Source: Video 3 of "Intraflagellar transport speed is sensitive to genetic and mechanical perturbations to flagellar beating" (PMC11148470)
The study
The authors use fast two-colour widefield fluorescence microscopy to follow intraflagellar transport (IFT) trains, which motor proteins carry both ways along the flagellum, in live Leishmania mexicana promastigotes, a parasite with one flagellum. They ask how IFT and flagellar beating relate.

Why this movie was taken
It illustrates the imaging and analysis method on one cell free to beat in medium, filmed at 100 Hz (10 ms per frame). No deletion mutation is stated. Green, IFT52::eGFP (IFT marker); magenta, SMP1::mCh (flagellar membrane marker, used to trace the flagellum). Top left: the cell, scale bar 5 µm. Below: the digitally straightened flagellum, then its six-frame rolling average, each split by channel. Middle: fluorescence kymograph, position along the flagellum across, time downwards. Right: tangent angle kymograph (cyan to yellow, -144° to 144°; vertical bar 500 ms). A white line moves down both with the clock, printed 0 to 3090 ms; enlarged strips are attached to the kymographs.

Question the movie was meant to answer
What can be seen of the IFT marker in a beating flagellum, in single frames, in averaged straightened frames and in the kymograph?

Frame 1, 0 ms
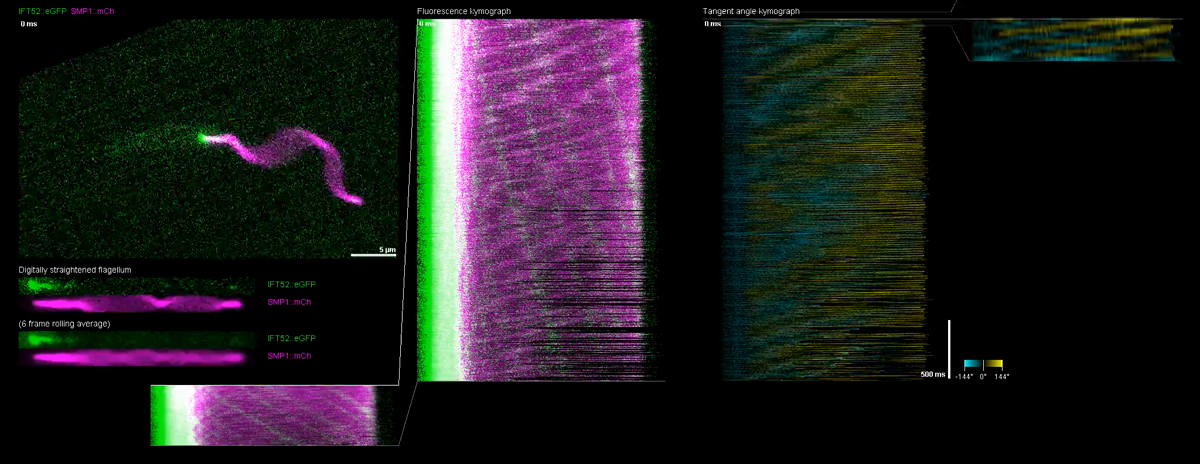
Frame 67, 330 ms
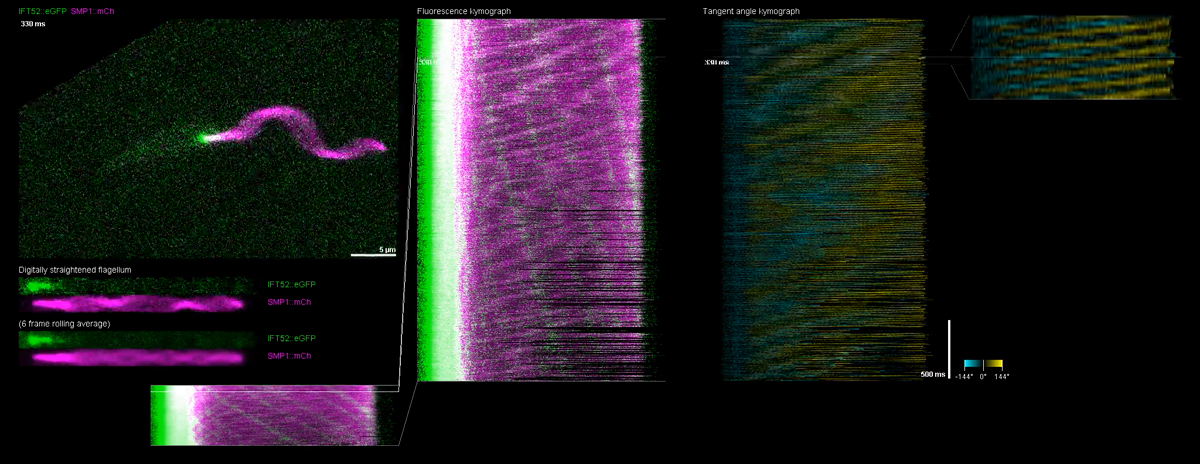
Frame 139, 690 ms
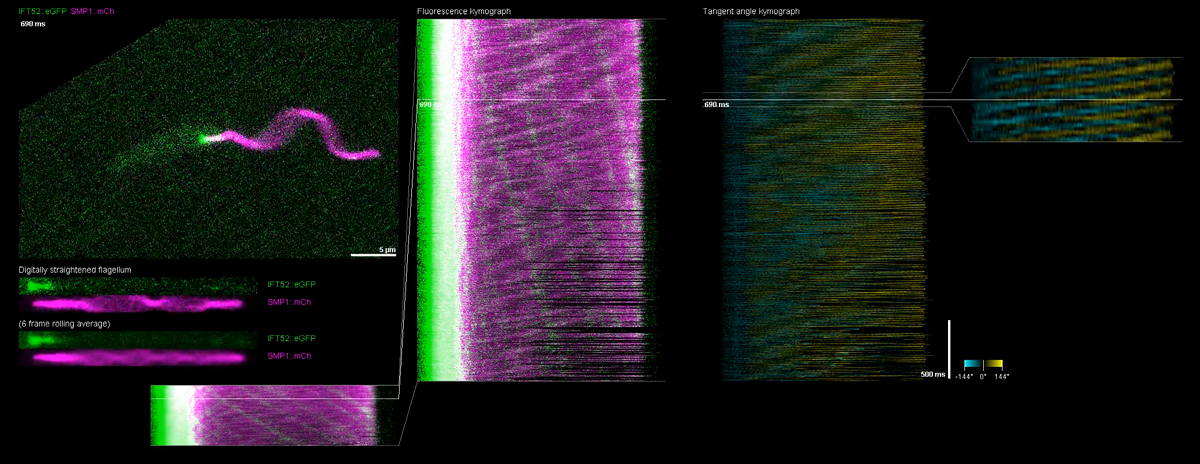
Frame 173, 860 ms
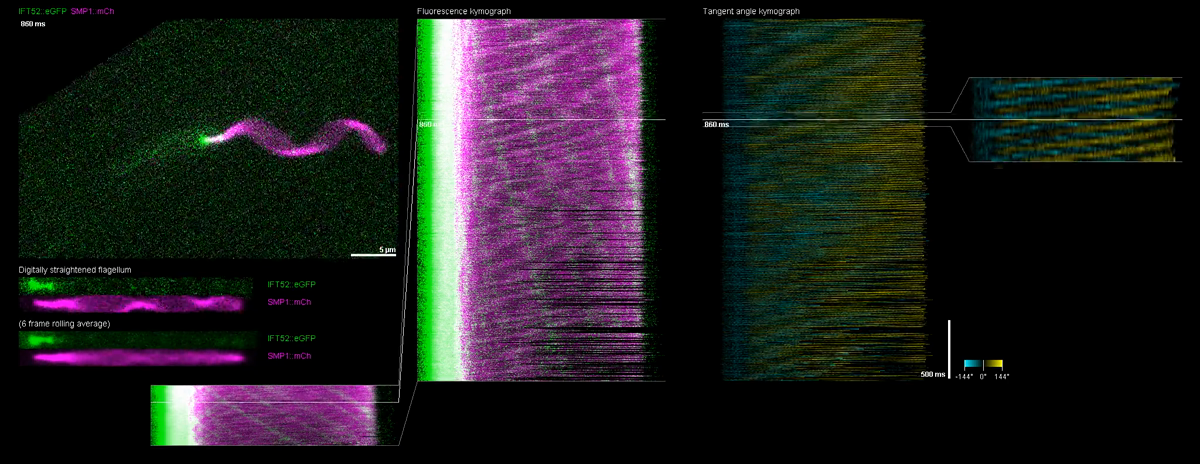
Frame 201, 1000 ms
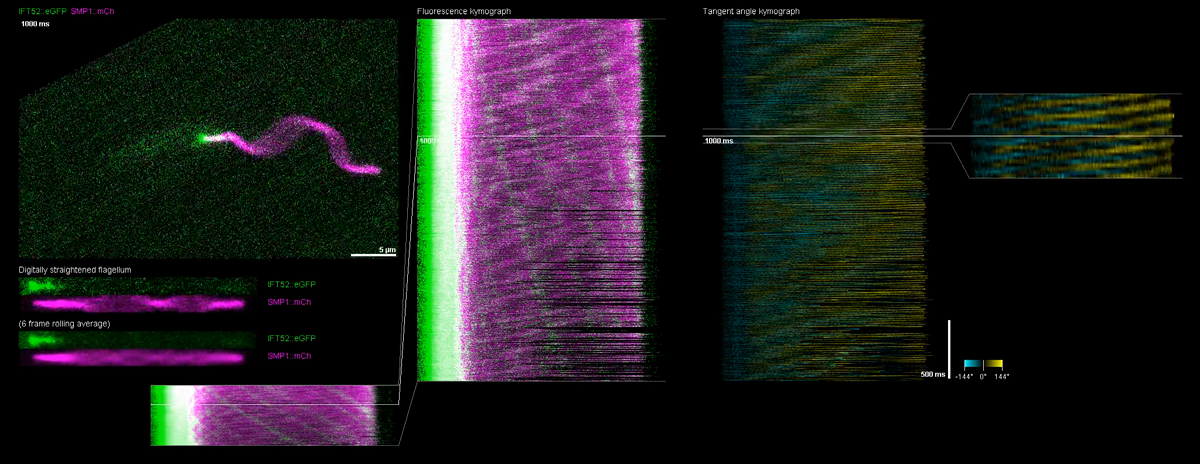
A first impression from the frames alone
Beat rate and train speed are both about twice usual values on the printed clock. SMP1 shapes nearly invert every 10 ms step and recur at about 20 ms, giving a beat near 50 Hz. Outward IFT52 streaks run at about 3.7 µm/s. The notes cite 20-25 Hz for this beat and 2.5 µm/s for T. brucei trains. Axonemal dynein and kinesin-2 are different motors, so a shared excess suggests a common cause: temperature, an energetic cell, or a wrong time base. The 500 ms bar agrees with the printed clock, but both would inherit the same wrong frame interval. Shape inversion at every step depends only on the ratio of beat rate to frame rate, so it would look the same for a 25 Hz beat filmed at 50 Hz. The frames show the ratio; the cause is a guess.

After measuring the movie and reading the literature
Movie clock probably runs twice too fast
In this one video the flagellum seems to beat, and its transport particles seem to move, about twice as fast as usual, probably because the printed clock counts 5 ms per camera frame where the paper says 10 ms; the paper's own figure puts this cell's beat at an ordinary 26 Hz.

The test that would settle this, hardware timestamps, could not be run, and everything below concerns one cell in one movie.

On the printed clock, this Leishmania flagellum does beat, and carry its transport trains, about twice as fast as expected. The tip-to-base wave runs at 51-53 Hz in 4 of 4 time blocks, and outward IFT52 streaks run at 3.1-3.5 µm/s in 6 of 6 windows, well above shuffled and reversed-direction controls. The first reader's suspicion of a wrong time base is the best-supported reading.

One detail changes. The flagellum does not invert at every acquired frame. The decoded set keeps every second one of 619 frames, and ten clock milliseconds span two file frames. The enlarged angle strip still holds the skipped rows, and there the wave is smooth, with about 3.9 file frames per beat. So the clock gives each file frame 5 ms.

The paper says otherwise. It states 100 Hz, and the Fig. S2 legend a 10 ms exposure, which cannot fit in 5 ms. Fig. S2 shows this same cell. In panel E the 50 ms bar covers five rows, 10 ms each. Panel F plots the beat at about 26 Hz on a 0-50 Hz axis. The measured 0.26 cycle per file frame gives the same value at 100 Hz. The trains then move at 1.6-1.75 µm/s, close to other beating flagella in the paper, and the beat fits the low end of 26-34 Hz measured in 126 L. mexicana cells elsewhere.

Several measurements go against this or weaken it. The 500 ms bar in Fig. S2F spans about 100 frames, agreeing with the movie clock and contradicting panel E. Other cells beat at about 33 and 38 Hz in Figs 3A and 2G, so fast beats occur. Video 2 gives about 18 Hz and 1.4-1.6 µm/s on its clock, ordinary values, but Fig. 2G, which it is said to animate, shows 38 Hz; it may be a different recording, so it is not a clean control. Figure and movie length bars disagree, and the movie flagellum is long, 22.6 µm, so absolute train speed is insecure.

Why the clock is off is untested; reuse of Video 2's 5 ms setting is a guess. This is a probable labelling fault, not fast biology. Rates read from Video 3 should probably be halved. The paper's plotted frequency for this cell is already the ordinary one, and its train speeds in beating flagella come from IFT172 lines, so I see no effect on its conclusions.

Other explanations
1) Clock right, cell acquired at 200 Hz, with text, S2E bar and S2F axis wrong: about 10%. For: movie clock, movie bar and S2F bar agree; other cells were filmed at 200 Hz; labels elsewhere in the paper are loose. Against: stated 100 Hz and 10 ms exposure, S2E bar, S2F axis, and both rates would exceed this paper's plotted values.
2) Energetic or warm cell speeding both motors: about 2%, within rival 1. Against: imaging at about 22 °C. Not testable in one cell.
3) Aliasing at half the frame rate: excluded as the cause; the wave is smooth in the full-rate strip, and the inversion comes from keeping alternate frames.
4) Length-scale error: cannot change beat frequency. Length labels do conflict (S2A's 10 µm bar makes the flagellum about 1.25 times longer than the movie bar; S2D runs to about 35 µm). Movie arc length is 22.6 µm against 14.3 ± 4.4 reported for parental cells, so absolute train speed is insecure in either direction.

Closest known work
PMC11148470 (opened): nearest; same cell, Fig. S2F about 26 Hz. Left as new: only that Video 3's clock and bar disagree with it by a factor of two, a labelling note and not biology.
PMC6333917 (opened at passages): 126 L. mexicana cells, single planar beat frequency 26-34 Hz; matches 26 Hz, not 52; no IFT.
PMC6737910 (opened at passages): cites about 20-25 Hz tip-to-base beat in Leishmania; no IFT.
PMC4003483 (opened at passages): T. brucei IFT27 anterograde 2.5 ± 0.68 µm/s; another species.
PMC11307326 (commentary on the source; tried, not available).

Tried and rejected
One-sided spectrum of decoded frames (47-50 Hz): folds at its Nyquist limit; replaced by a direction-resolved fit and the full-rate strip. Duplicate display frames: successive decoded frames all differ and the strip shows a separate wave phase between them. Video 2 as a clean control: its two period measures agree, but at 18 Hz they are half of Fig. 2G's 38 Hz; it may be another recording (its beat switch and 18 Hz resemble Fig. 3D) or have its own labelling fault. Literature searches gave no note of this clock error.

